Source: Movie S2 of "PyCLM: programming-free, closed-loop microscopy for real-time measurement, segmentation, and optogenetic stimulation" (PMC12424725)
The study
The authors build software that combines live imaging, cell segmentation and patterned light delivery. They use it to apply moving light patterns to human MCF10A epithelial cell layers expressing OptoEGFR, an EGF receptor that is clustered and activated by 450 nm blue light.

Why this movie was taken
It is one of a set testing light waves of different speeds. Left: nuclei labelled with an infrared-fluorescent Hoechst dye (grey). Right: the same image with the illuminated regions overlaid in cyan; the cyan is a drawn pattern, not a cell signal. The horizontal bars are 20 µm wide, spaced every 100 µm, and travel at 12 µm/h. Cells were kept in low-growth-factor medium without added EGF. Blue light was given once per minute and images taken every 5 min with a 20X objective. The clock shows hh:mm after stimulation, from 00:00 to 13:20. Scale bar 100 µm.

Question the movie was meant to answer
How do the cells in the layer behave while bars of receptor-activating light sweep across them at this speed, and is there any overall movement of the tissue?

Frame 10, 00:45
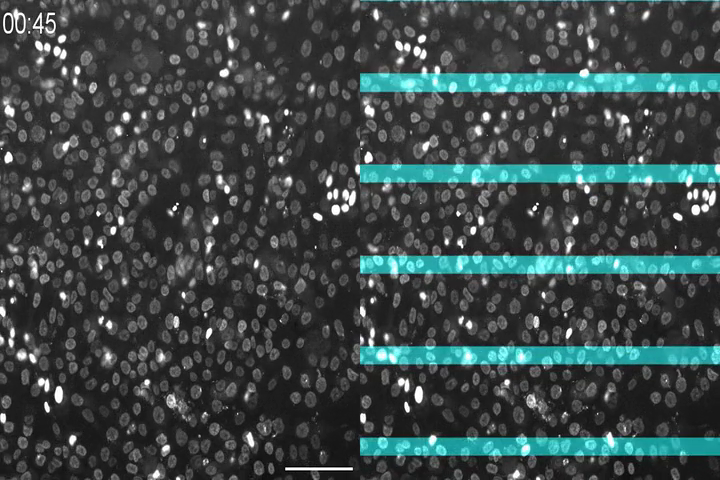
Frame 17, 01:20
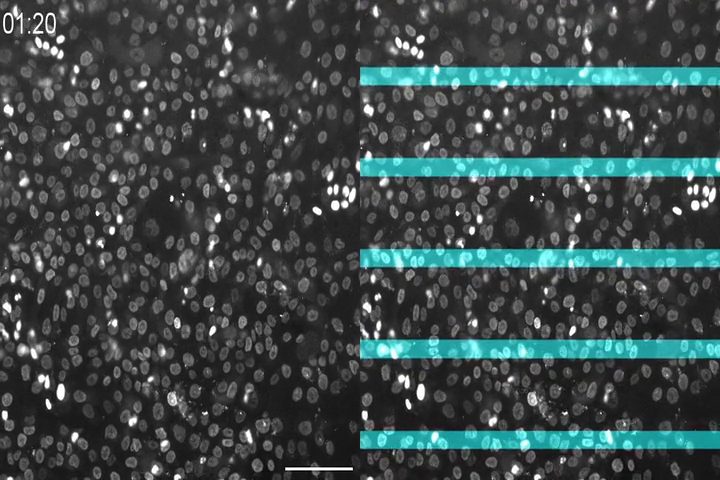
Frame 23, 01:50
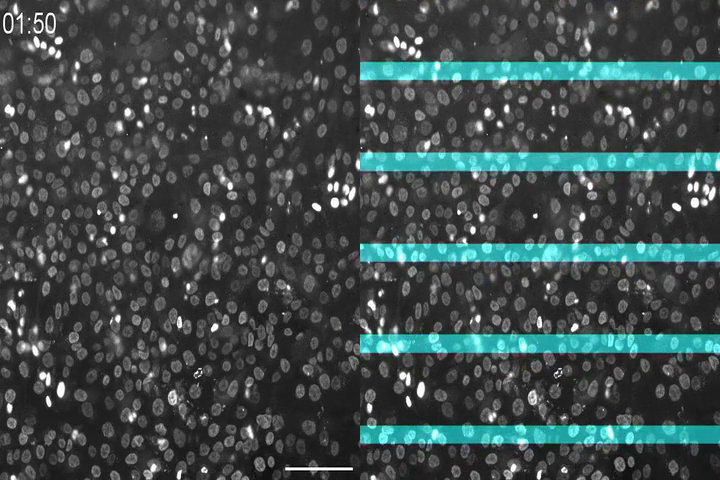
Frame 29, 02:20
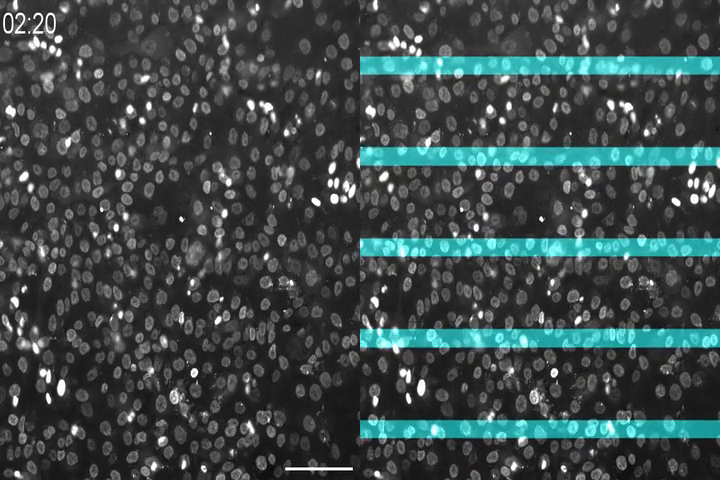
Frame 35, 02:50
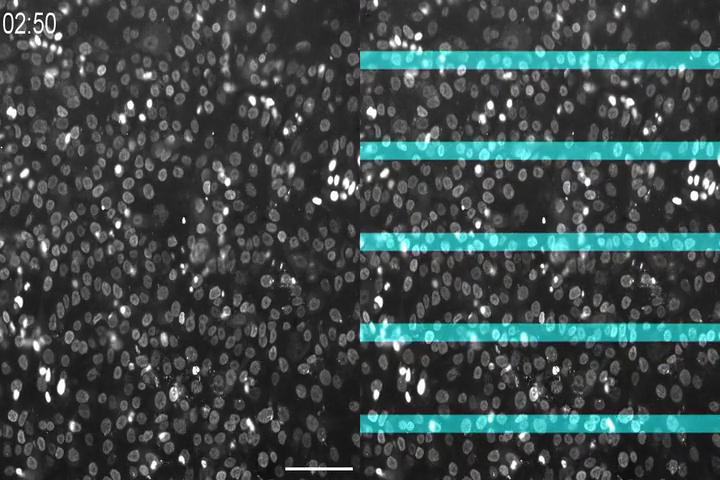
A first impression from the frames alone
The sheet follows the imposed EGFR wave, with a speed peak that trails each bar. From about 00:30 nuclei drift with the bars, totalling roughly 60 µm while the pattern travels 160 µm. Earlier tracking in the notes puts the fastest nuclei from the bar centre to just behind it. The speed and slight density peaks lie about 9 µm behind the centre, equivalent to about 45 min at this wave speed. In wounded epithelia, cells usually migrate against an Erk wave, so movement with the wave is the unexpected sign. One inference is that a freshly lit front and a slowly decaying dark rear give each cell a traction bias that lags receptor activation. Another is that lit cells draw in or compress neighbours, and the pull is rectified by the moving pattern. Neither force nor Erk is imaged.

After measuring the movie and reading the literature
Cell sheet follows slow moving light bars
In one filmed layer of human epithelial cells, all 163 nuclei followed for ten hours or more were carried along with slowly moving bars of receptor-activating light, fastest near each bar's rear edge, which the source paper already plots; a 45-minute delay does not explain where that peak lies.

Not testable here: no reversed-wave or dark movie, and no force, cell-shape or Erk images. What follows is a movement result from one field, with mechanism untested.

The observation is real. All 163 nuclei tracked for ten hours or more moved over 10 µm with the bars, as did 990 of 1,285 tracked for two hours or more; 15 moved that far against them. The median is 60 µm per 13.3 h. Motion is slow in the first half hour, then about 5 µm/h. It is fastest, about 6.5 µm/h, from the bar centre to 20 µm behind it and slowest, about 3.7, ahead in the gap. Waves of the wrong speed, direction or wavelength fit far worse, reversed imaginary bars give almost nothing, and a synthetic flow is recovered. Unexplained sideways drift of 2 µm/h means some of the forward motion could also be drift.

Around a static lit circle cells move inward. Under 50 µm/h bars they step back to each oncoming bar and then follow it, without net drift after the first hour or two; early on that field drifts at 2.6 µm/h. The best inference is attraction to lit tissue that slow bars turn into transport. Two results sit badly with a simple symmetric pull: stationary bars in the paper show no clear two-sided pattern, and such a pull gives no average motion. Polarisation of rear-edge cells and contraction of lit cells both remain possible.

The 45-minute lag fails. It predicts a peak 37 µm behind 50 µm/h bars; I find 17-20.5, and the paper's curves from 18 to 50 µm/h all peak about 20-25 µm behind. The trail is nearer a fixed distance than a fixed time. The density peak is where conservation puts it, though smaller than predicted, so it does not show compression.

The source paper already reports the drift, its dependence on wave speed, the phase curve and the contrast with wounds. The nearest model opened allows with-wave motion if active cells shrink.

One lead remains. In the first 40 minutes the speed peak is 25 µm behind the bar; in 18 of 18 later windows it is within 12 µm. But nuclei ahead did not consistently move back (83 of 161), and top and bottom of the field differed. Hourly phase curves from the authors' five replicates would settle it.

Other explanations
1. Stage or medium drift is the whole cause (about 5%). For: sideways drift of about 2 µm/h here, 9 µm/h early in S1, 2.6 µm/h early in S3; no fixed substrate marker. Against: it cannot make the phase-locked part; the paper's five 12 µm/h replicates all move with the wave (about 2.4-5.8 µm/h, Fig. 2C). It may add 1-2 µm/h.
2. Fixed 45-min biochemical lag (under 5%). For: it fits 12 µm/h alone and is near the 24-30 µm/h curves. Against: peaks at 40 and 50 µm/h.
3. Lit cells contract and signal-dependent friction rectifies the pull (about 40%, a subtype of the best explanation). For: a published model gives with-wave movement when ERK shrinks cells (PMC7892579). Against: area, force and ERK not measured.
4. Cells at the rear edge polarise toward the light (about 45%, the authors' reading). For: Fig. 2D and a check. Not separable from 3 with nuclei.
5. Passive bunching alone (under 5%). Modulations of 1.4-3 µm/h would give 0.08-0.38 µm/h of drift, against 4.9 seen.
6. Tracking or overlay artefact (under 2%): unmarked panel used; wrong-wave, imaginary-bar and synthetic tests passed, except the 0.57 reversed-bar value on S1, explained by its inward flow (inference).

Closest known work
PMC12424725 (opened; source) is the nearest: same drift, phase curve, speed dependence and contrast with wounds. What is left is the density profile, which follows from conservation in phase, and the onset of the phase curve.
PMC7892579 (opened): model of epithelial sheets under ERK waves; movement against the wave normally, with it if ERK shrinks cells, back and forth without friction modulation. Theory, MDCK-based.
PMC6555803 (opened): light-seeking particles carried by slow pulses, mostly moved against pulses near their own speed, not displaced by fast ones. No backward regime seen here. Not cells.
PMC4272253 (opened): Dictyostelium in attractant waves; rectified only at intermediate speeds, but net movement is against the wave.
PMC9282860 and PMC8664931 (search listing only): receptor memory and cellular inertia.
The source's refs 15 (zebrafish scale) and 18 (OptoEGFR migration) were searched for but not found here, so they are unchecked.

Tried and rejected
Fixed 45-min lag: rejected by S3 and Fig. S1B. My own 'rear edge plus ten minutes' account: withdrawn. Density peak as independent evidence of compression: not supported; the phase follows from conservation, the measured range is smaller than predicted. Bunching alone: too small. Brightness bias: dim and bright nuclei agree. Stage drift as sole cause: rejected, though it may contribute. Early two-sided pull: weakened by 83 of 161 and the top-bottom difference. First detector missed dim nuclei; threshold lowered.

